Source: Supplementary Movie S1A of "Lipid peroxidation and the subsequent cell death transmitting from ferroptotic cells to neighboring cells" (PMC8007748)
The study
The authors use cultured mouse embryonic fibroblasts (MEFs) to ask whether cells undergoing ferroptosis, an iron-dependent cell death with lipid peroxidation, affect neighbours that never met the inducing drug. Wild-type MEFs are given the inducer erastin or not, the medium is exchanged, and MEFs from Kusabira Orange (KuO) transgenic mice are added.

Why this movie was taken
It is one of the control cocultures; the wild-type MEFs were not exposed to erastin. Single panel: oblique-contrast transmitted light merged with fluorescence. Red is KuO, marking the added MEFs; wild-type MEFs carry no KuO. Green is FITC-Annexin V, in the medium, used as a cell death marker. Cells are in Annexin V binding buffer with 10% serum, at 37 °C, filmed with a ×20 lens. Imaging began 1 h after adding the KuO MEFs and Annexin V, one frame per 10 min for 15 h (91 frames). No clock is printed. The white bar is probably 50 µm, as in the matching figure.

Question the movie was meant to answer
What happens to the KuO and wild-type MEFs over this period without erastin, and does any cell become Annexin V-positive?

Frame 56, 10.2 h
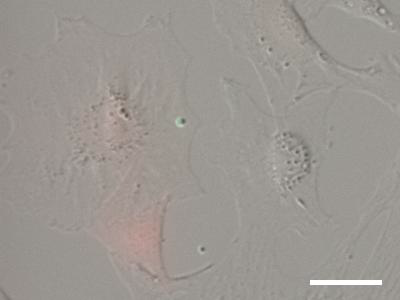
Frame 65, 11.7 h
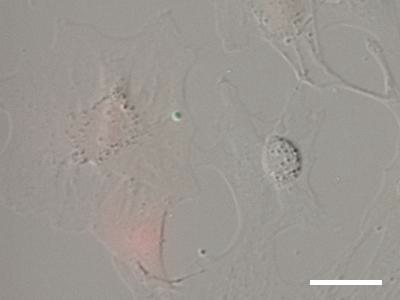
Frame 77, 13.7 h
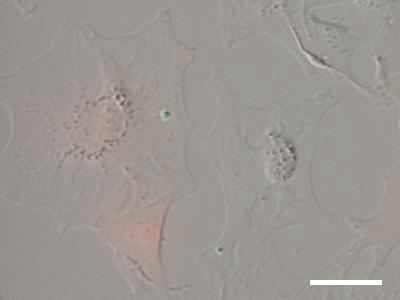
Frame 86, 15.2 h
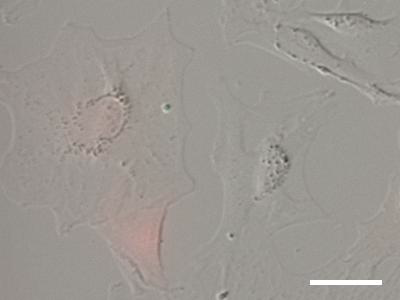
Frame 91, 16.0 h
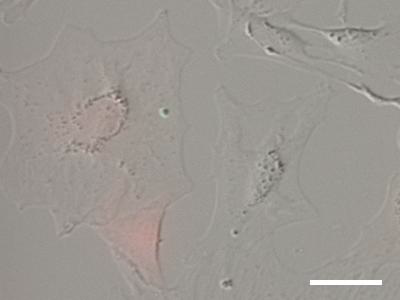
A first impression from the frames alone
A particle fixed for about 11 h is picked up and carried toward the unlabelled cell, ending in line with its trailing granules. Seen: this body, about 5 µm across, had a faint Annexin V rim at several earlier times. It barely moved from 1.0 to 12.5 h. From 13.0 h it travelled roughly 25-30 µm in about 3 h toward the unlabelled cell, while that cell's margin was creeping into the gap. By 15.5-16.0 h the cell's granules had strung out along a line that ends near the body. Established: adhesion to a lamella couples surface particles to slow rearward flow, and fibroblasts can engulf phosphatidylserine-bearing debris. Inference: the lamella captured the body and hauled it inward, and granules may be moving toward it or sharing a contracting tail with it. The notes mention the body only as stuck debris and explain the granule string separately. If capture is right, a wild-type cell is clearing weakly Annexin V-positive material in a control culture.

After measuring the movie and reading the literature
Cell edge picks up stuck debris, carries it inward
One small speck that had sat almost still beside a fibroblast for about 12 hours started to move just as the advancing cell edge passed over its position, and went about 26 µm inward over that cell in three hours, which looks like the ordinary pick-up of debris by a crawling cell.

What is missing comes first. Nothing here measures the flow of the lamella, the height of the particle, or uptake; patch tracking of the lamella found almost no inward motion. What is seen is one particle, one cell.

Spreading fibroblasts carry particles stuck to their edge back toward the nucleus. The first reader thought this happened here, and the core of that stands. The body lies on bare substrate beside a KuO-bright MEF. It moved 4.4 µm between frames 20 and 70, then 25.6 µm between frames 72 and 91, fastest just after the start. The curved edge of an unlabelled cell is within a body's width from about frame 63-65 and meets the body at 71-73. At 73-74 the edge signal switches from the body's lower right to its upper side: the body is now on the cell side, and it moves inward while the edge keeps advancing outward. The proposed refutation, motion before arrival of the edge, is not met. Closeness alone did not start motion, since the edge hovered near for up to 80 minutes. A nearby static dot stayed put.

In the other control movie, one sphere touched by an unlabelled cell's edge at frames 19-22 appears beside that cell's granules by frames 24-26, while an untouched sphere stays still. I infer that it is the same sphere. That is 1 of 4 other movies opened; the three erastin movies were not testable as viewed.

Three further parts of the reading do not hold up as stated. The Annexin V rim is one or two grey levels in blocky colour, against ten or more for a truly green body, so clearance of dead-cell material is unsupported. Engulfment is not shown: the body keeps its contrast and never joins the granules. Granules moving to meet it: the gap falls from 47 to 14 µm after frame 76, but at the same threshold it was already falling from 70 to 58 µm before the body moved. That argues against capture as the cause. Ownership of the edge is also uncertain, as flat cells overlap there.

In the parts searched, the paper does not mention it; Fig. 6B uses this field and marks only living KuO cells. The nearest known result is bead transport on 3T3 fibroblasts, about seven times faster. Pulling by cell contraction remains a fair rival to lamella flow. A real but ordinary event, of low interest.

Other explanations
1) Stage drift, refocus or splice: under 1%. 2) Free drift that coincides with contact: about 5%; no z data. 3) Pulled by cell contraction, a tail or a fibre rather than by lamella flow: about 25%. For: no independent flow measured; by frame 82 a ridge and granule string run toward it. Against: the touching edge is protruding, not retracting, at onset. 4) Internalised by frame 91: about 15%, as a later step, not exclusive; no loss of contrast, not joined to the granules. 5) Granules recruited to the captured body: about 5%. The gap shrinks, but the granules were already extending that way at frames 66-72, before the body moved, which speaks against capture as the cause; cell elongation on that axis fits as well. 6) Annexin V-positive debris being cleared: about 10%; colour is near codec noise.

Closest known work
PMC5299216 (opened), nearest: a bead placed on the lamellipodium edge of a Swiss 3T3 fibroblast travels rearward at 46.6 nm/s (about 2.8 µm/min), as fast as its actin; it also cites that small objects bound near the cell edge are carried toward the nucleus. Same: particle meets a fibroblast edge and moves inward. Differs: coated 1 µm bead placed by optical trap, faster, flow measured. PMC6796833 (opened): NIH3T3 cells engulf dying NIH3T3 cells; differs in that uptake is proven with labelled whole cells. PMC2535565 (abstract only): fast lamellipodium and slow lamellum flow. PMC5712531 (abstract only): fibroblasts long known to take up apoptotic cells. PMC8185102 (abstract only): phagocytosis of ferroptotic cells. Left as new: only that an unplaced particle of unknown nature does this in this control field.

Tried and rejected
Against or uninformative: lamella patch tracking found almost no inward flow. The ring-texture test failed its positive control for lamella (0.01-0.03, like bare glass at 0), so it is used only for the position of the bright margin; its automatic ridge distance merely found the body's own halo. Granule distance depends on threshold. Blob-linking also follows granules and cell parts, so it gives no count. The S1B tracker lost its sphere, so S1B rests on viewing. A black clump on the broad KuO cell may have moved to near the nucleus at frame 47; identity unsettled, not counted. Annexin V rim: near codec noise. Duplicate frames and drift: none of importance. Erastin movies S1D and S1E: too crowded for the test as viewed.

